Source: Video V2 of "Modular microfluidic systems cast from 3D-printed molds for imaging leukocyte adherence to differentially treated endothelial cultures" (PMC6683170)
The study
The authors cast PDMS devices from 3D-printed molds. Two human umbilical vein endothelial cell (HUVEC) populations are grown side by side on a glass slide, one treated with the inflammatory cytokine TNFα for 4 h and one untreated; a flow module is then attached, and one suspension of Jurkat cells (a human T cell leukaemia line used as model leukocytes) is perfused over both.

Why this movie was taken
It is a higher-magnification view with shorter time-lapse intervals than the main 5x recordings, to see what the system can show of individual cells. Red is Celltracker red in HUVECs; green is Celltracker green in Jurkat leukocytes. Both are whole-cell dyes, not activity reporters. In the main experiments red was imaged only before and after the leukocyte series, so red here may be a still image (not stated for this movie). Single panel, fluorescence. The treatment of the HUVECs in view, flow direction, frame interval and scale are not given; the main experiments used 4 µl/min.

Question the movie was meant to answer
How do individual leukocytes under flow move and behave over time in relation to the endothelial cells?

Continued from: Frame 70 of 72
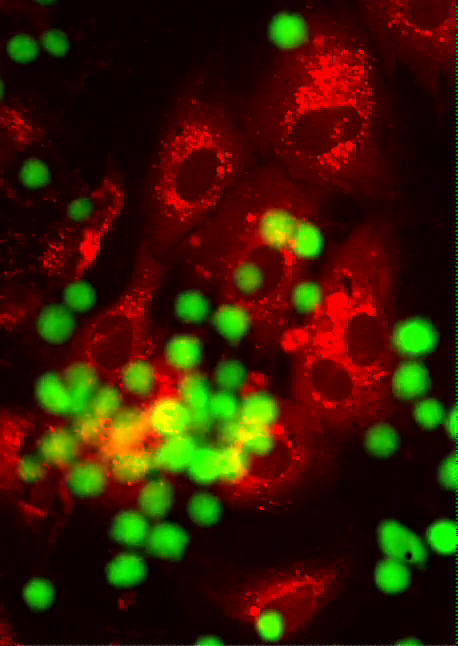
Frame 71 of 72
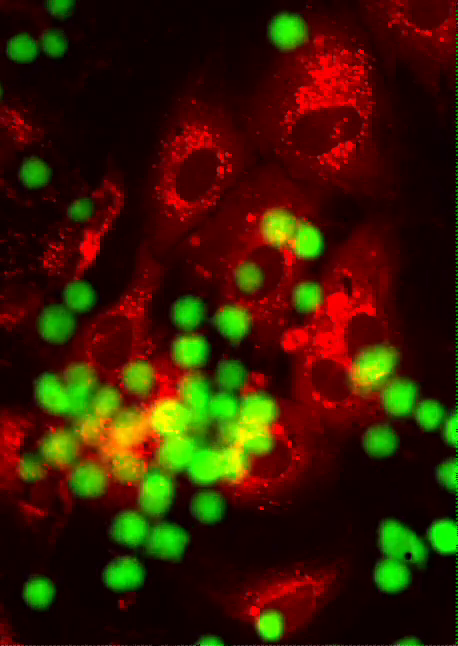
Crowding turns a slowed Jurkat aside instead of stopping it. The bright follower, now stretched along its path, moves about one and a third diameters, faster than in the last interval, swinging sideways past the edge traveller ahead and onto the edge of the binucleate-looking HUVEC. The cell ahead probably deflected it, and drag broke any weak bonds before they could accumulate. My suggestion that it was slowed by the leader's wake could hold only briefly. The leader itself slips over half a diameter around its attached neighbour, which barely moves and so is the more firmly bonded.

Upstream of the crowd, the recent newcomer among the HUVECs edges only about a quarter diameter downstream and comes almost against the earlier arrival below it, which shifts sideways by a similar amount, perhaps nudged or linked by a tether. At the crowd's downstream tip, one Jurkat brightens and lengthens toward the crowd, probably because a stacked cell slid onto it. Most others hold.

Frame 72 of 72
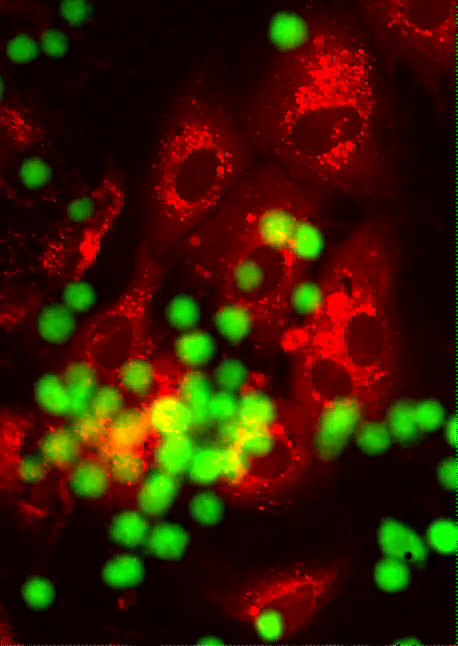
The two newcomers beside the binucleate-looking HUVEC respond differently to crowding. The follower travels about two diameters, faster than before, curving around the HUVEC's downstream margin; its long, two-toned outline is probably smear from motion during exposure. Any endothelial bonds it made were too few or too brief to hold it. The leader slips just over half a diameter and lodges between two attached Jurkats, one of which shifts slightly, so it is probably braked by contact. Given how earlier wedged cells escaped, this need not be arrest.

Upstream of the crowd, the two latest arrivals move apart sideways by small steps, which counts against the linking tether I suggested, at least a taut one.

Overall, the movie shows a largely persistent attached population and newcomers that slow, deflect and sometimes escape, but also accumulate. At least six that arrived during the movie are still attached or creeping, and Jurkats cover roughly 30% more area than at frame 1. Without the HUVECs' treatment or a control, it cannot tie this adhesion to TNFα or to particular molecules.

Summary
HUVECs form the wall of a simplified vessel, and Jurkats perfused over them stay or leave depending on whether their bonds outlast drag. About thirty Jurkats already crowd one endothelial region at frame 1. Most of them, and many isolated cells, hold to frame 72. Newcomers enter as smears, moving two to three or more diameters per frame, then become round as they slow, probably by sinking toward the wall and forming tethers (frames 15–19, 53–60). Many then slip: stacked cells come off or apart (frames 5–9, 29–37), one is released beside an endothelial edge (43–45), and others are deflected by attached cells (46–50, 69–72). Others stay, so Jurkats accumulate and cover roughly 30% more area by the end. Retained arrivals include one beside the tapered pair from frame 28, one on weakly labelled surface from frame 31, and one shed across the crowd that remains in the cluster below it (30–72). Another creeps about 1.7 diameters past the binucleate-looking HUVEC from frame 45 to 66. The HUVEC image is apparently one still, so it can reveal no endothelial response.

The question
The movie answers this partly. It clearly separates several behaviours: stable attachment (frames 1–72), free travel (frames 28, 45 and 66), braking (53–58), slow creep (37–66), brief stops followed by escape (42–45), apparent lasting arrest (28–72 and 31–72), and deflection by attached neighbours (69–72). Braking occurs over HUVECs and also over weakly labelled surface, and neighbours both delay and divert cells. It cannot distinguish rolling from sliding, or endothelial bonds from slow near-wall fluid or shelter by attached cells, and overlapping cells make some identities uncertain. Without frame interval, scale, treatment or a control, it gives no true speeds and no evidence about TNFα or particular adhesion molecules.

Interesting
1. Some attached Jurkats move upstream by up to about half a diameter (frames 28, 50–52, 59), which steady drag cannot produce. Elastic membrane tethers, contraction or crawling could do this; primary T cells crawl upstream on TNFα-treated HUVECs through LFA-1 and ICAM-1 (PMC6527389), but these moves are short and some reverse. The motion is fairly certain, its cause is not. A membrane dye with faster imaging would reveal tethers; blebbistatin, stopped flow and LFA-1 blocking would test contraction, drag and crawling.

2. Adhesion is patchy: Jurkats crowd one region, yet some persist on weakly labelled surface. In the study's wider-field recording, Jurkats also hold in the strip between the two HUVEC cultures, at a density not far below that over the cells, so retention does not by itself prove binding to endothelium. Uneven endothelial adhesiveness, dim HUVECs, binding to exposed substrate, or settled clumps remain possible. VE-cadherin, E-selectin and VCAM-1 staining, cell-free slides and VLA-4 blocking would separate these.

3. The tapered Jurkat changes shape repeatedly: its upstream point blunts and re-extends (frames 7–24), it becomes compact (41), then is pointed at the opposite, downstream end (43–48) before blunting. Its dye shifts from one end to the other while the total changes little, which fits actomyosin remodelling of a still-attached cell. I am confident of the shape changes, but two overlapping cells could mimic them. Nuclear and F-actin labels, with latrunculin or myosin inhibition, would decide.

